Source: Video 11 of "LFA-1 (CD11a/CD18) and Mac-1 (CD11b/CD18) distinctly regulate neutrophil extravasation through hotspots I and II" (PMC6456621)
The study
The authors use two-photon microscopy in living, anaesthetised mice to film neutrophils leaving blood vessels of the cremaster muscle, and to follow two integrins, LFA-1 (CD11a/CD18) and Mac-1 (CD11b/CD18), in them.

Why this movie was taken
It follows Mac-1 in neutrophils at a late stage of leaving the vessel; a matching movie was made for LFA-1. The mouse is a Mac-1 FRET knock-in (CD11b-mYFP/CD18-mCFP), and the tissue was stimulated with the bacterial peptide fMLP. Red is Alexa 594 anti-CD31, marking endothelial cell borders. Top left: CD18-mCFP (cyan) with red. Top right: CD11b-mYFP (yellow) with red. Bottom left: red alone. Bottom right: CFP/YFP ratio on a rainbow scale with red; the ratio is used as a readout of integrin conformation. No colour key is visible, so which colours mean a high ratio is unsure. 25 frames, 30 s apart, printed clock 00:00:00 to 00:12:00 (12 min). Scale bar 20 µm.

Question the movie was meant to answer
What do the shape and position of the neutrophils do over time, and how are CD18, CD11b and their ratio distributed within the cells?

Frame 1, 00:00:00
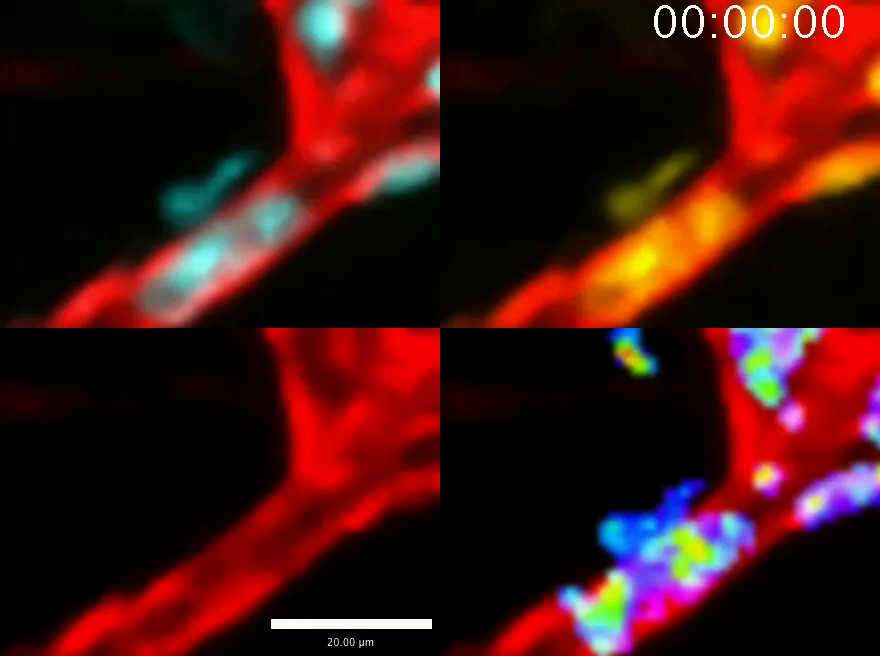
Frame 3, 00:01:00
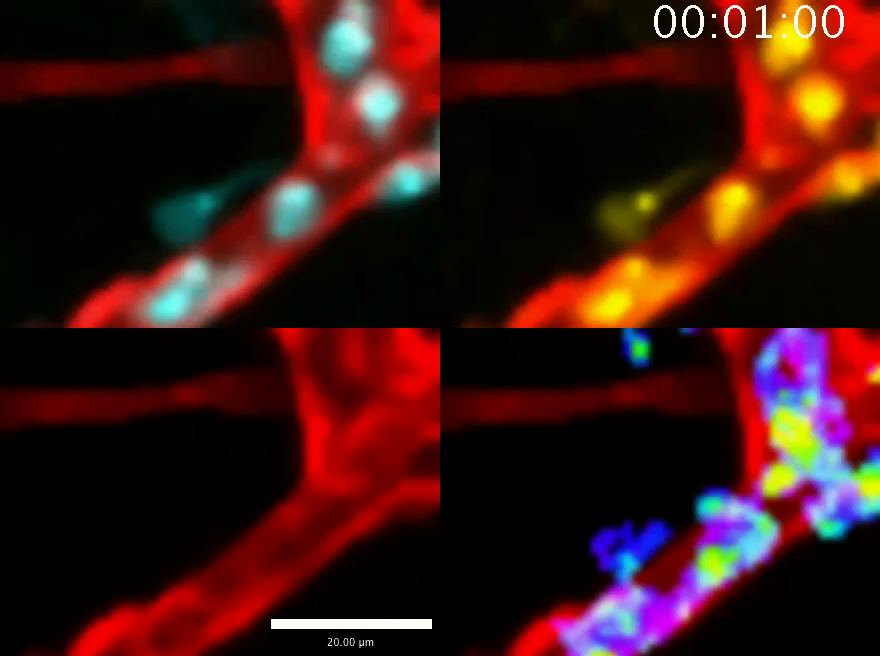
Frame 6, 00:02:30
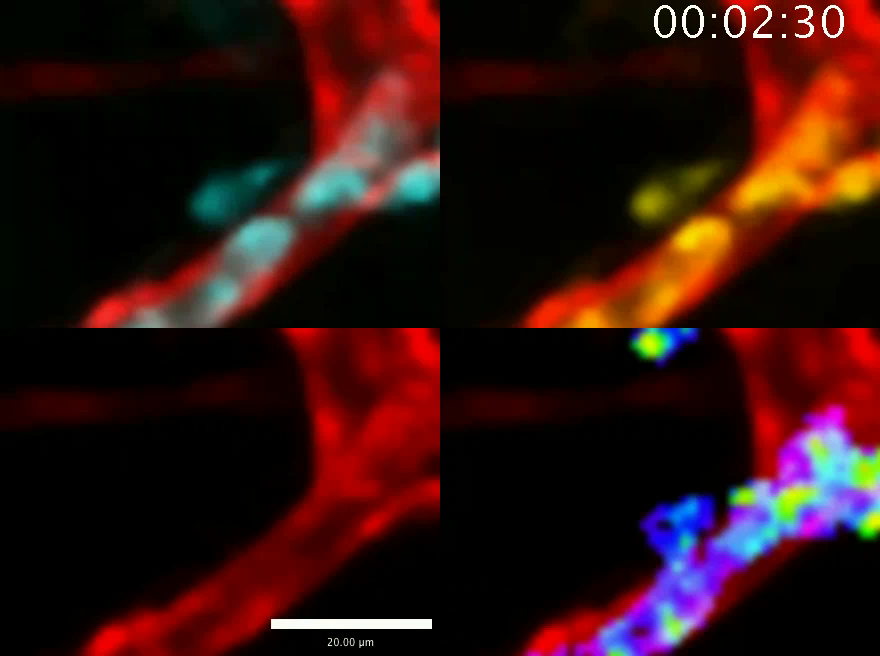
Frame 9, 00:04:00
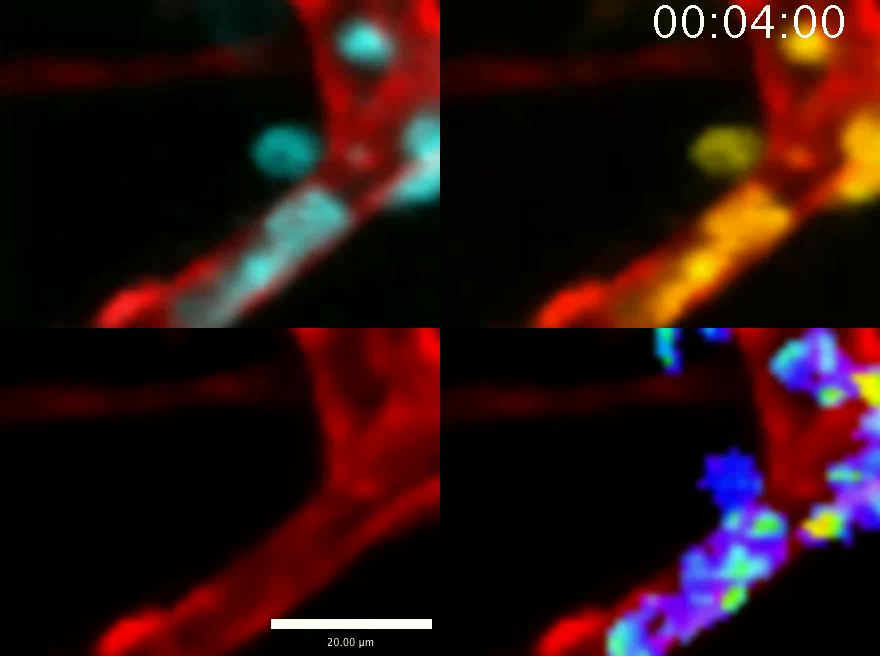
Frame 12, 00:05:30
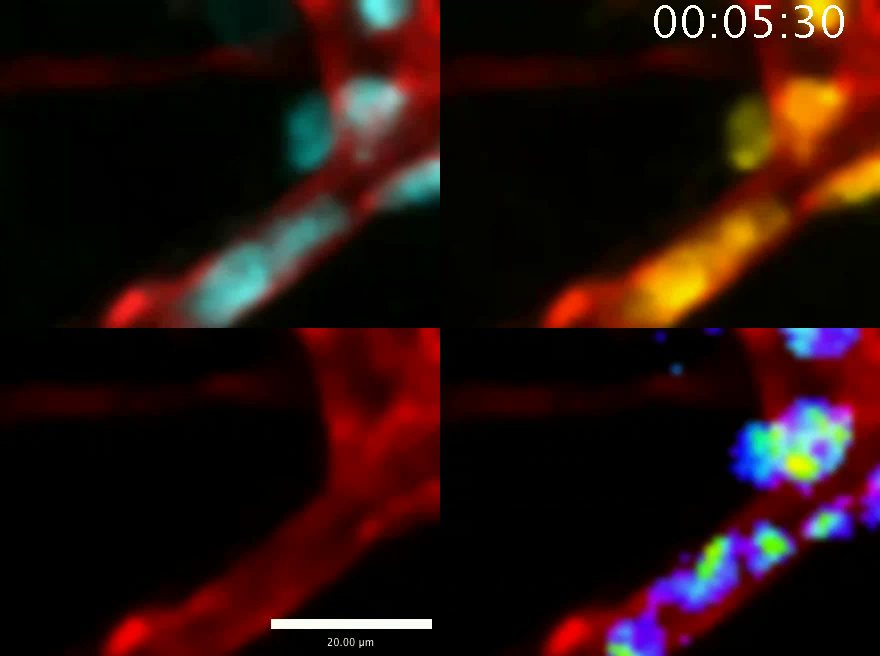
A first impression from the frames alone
Two stretches in different directions from almost the same wall point, with a full return in between. Seen: the cell is stretched from a wall end near the junction at 00:00:00-00:02:30, with its body lying alongside the branch. The body then gathers to that wall end by 00:03:30. It tapers to nearly the same place at 00:06:30 and 00:10:00, and draws a tail from within about 2 µm of it at 00:11:30-00:12:00, now pointing straight out into the tissue. Inference: one long-lived hold survives a failed departure, recoil and pivoting. The notes treat it as adhesion to the outer wall. It could instead be the rear still caught in the exit pore, so the cell would be leashed to its crossing site for the whole movie. Known: elongated neutrophil uropods late in extravasation have been described. A leash that resets the cell and lets it try again in another direction is less obvious.

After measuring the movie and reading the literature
White blood cell stretches, recoils, then stretches again
One neutrophil just outside a blood vessel stretched away from the wall, shrank back against it, shifted along it, and stretched away again about 30 degrees off its first direction, holding a wall contact that moved by about 2 micrometres or more instead of one fixed point.

Said first: the claim of one lasting wall point came out against, and the tests for its cause (raw 3D stacks, pericyte or laminin label, tail cutting, counts over many cells) cannot be run here. Everything below rests on one cell in this movie and one in a sibling.

What is seen. A neutrophil outside the vessel is 16-18 µm long for two minutes, shortens to about 9 µm by 04:00 with a 5 µm shift toward its wall end in 30 s, stays compact until 11:00, then stretches to 18.6 µm at 12:00. The two stretches differ by about 30 degrees. The reader was right about this sequence.

Where it holds on. The vessel drifts 7 µm, so I registered to CD31 and repeated this on two separate wall regions; position error is about 0.5 µm. At 03:00 the cell's contact begins 1.9 µm below the late site. At 07:30 the cell has crawled up the wall and its lower edge ends close to the late site, so those two frames share no visible contact. The last tail aims 1.7-2.7 µm from the early point, and the yellow channel agrees. One steady site from about 03:30 onward remains possible, because dim yellow signal reaches the late site at 07:30. A thread outside the plane also remains possible. At 12:00 the tail fades before the wall, so it may have let go.

Other movies. Five were opened. In one cell of Video 10 the body reaches 18 µm from a bright wall body, is back within 7 µm, then leaves about 30 degrees higher; the wall body barely moves and remains afterwards. The second tail does not plainly reach it, so it may be a fragment left behind. Videos 6 and 7 show held, lengthening cells, without a redirected second stretch seen.

What is known. The source says that cells repeatedly lengthen with the trailing edge attached until it retracts. Its Fig. 5b shows only the final frame of this movie; Fig. 3d and 3f show other stretched cells, and Fig. 3e necks through the pericyte layer. A later paper, PMC13694715, counts repeated probing and retracting at the pericyte layer, and PMC10431918 reports delayed uropod release. The 2012 paper most likely to overlap was unavailable.

Reading. Most likely ordinary repeated rear stretching and recoil, on a contact that slides or is remade. What is left is an order of events, recoil and then a new direction, in two cells. That the hold causes the redirection is untested, and nothing seen here shows a rear caught in a pore.

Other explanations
(a) One fixed hold for the whole movie, body pivoting (about 12%, pore included). For: contact stays within a few µm; a fixed site from frame 8 on is allowed. Against: frames 7 and 16 share no visible contact and the late tail is 1.7-2.7 µm off.
(b) Rear caught in the exit pore (about 5%, within a). For: Fig. 3e electron micrographs show necks through the pericyte layer, and Video 7 shows threads running to signal inside the vessel edge, so it happens in this tissue. Against here: no thread seen crossing CD31 and the contact moves. Not testable without pericyte or laminin label.
(c) Crawling along or within the outer wall, with two unrelated tails (about 13%). For: the cell moves up the wall in frames 11-16; the paper reports back-and-forth perivascular crawling. Against: about 5 µm of movement toward the tip in 30 s looks like recoil.
(d) Drift, projection or mistaken identity (about 5%). Drift was corrected three ways and the cell is isolated except in frame 13; depth remains unchecked.

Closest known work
Nearest: PMC6456621 (source, opened, text and figures): repeated lengthening with an attached trailing edge, same movie. Left over: the moving contact and the roughly 30 degree change between stretches.
PMC13694715 (GPR84, opened at passages): counts neutrophil oscillations, 'repetitive probing and retracting of the neutrophil cell body', at the pericyte layer, and tails tethered to the wall, more marked in knockout. Differs: scores protrusion through pericytes, not successive directions outside the wall.
PMC10431918 (CD31, opened at passages): delayed uropod detachment and marked elongation; passages read do not mention return and re-aim.
PMC3405502 (Hyun 2012): could not be opened; it may already show this sequence.
PMC3448630, PMC9672103: search results only.

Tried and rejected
Raw-frame positions: rejected, 7 µm drift. Automatic tracking of an intraluminal spot: failed when luminal cells passed; only isolated frames were usable. One-window registration: replaced by three windows, which raised the stated error. Independent YFP check: supports the shift from the early site, but weakens my earlier statement that frame 16 also misses the late site. In frames 3-5 YFP near the tip merges with luminal cells, so those tips rest on CFP masks. In Video 10 the automatic blob search caught other signal in frames 4, 7 and 34; hand-picked peaks were used for 4 and 7, and 34 was dropped. Its frame-22 core position was also biased toward the wall. CD31 gap as a pore: not testable. The 2012 paper: unavailable.

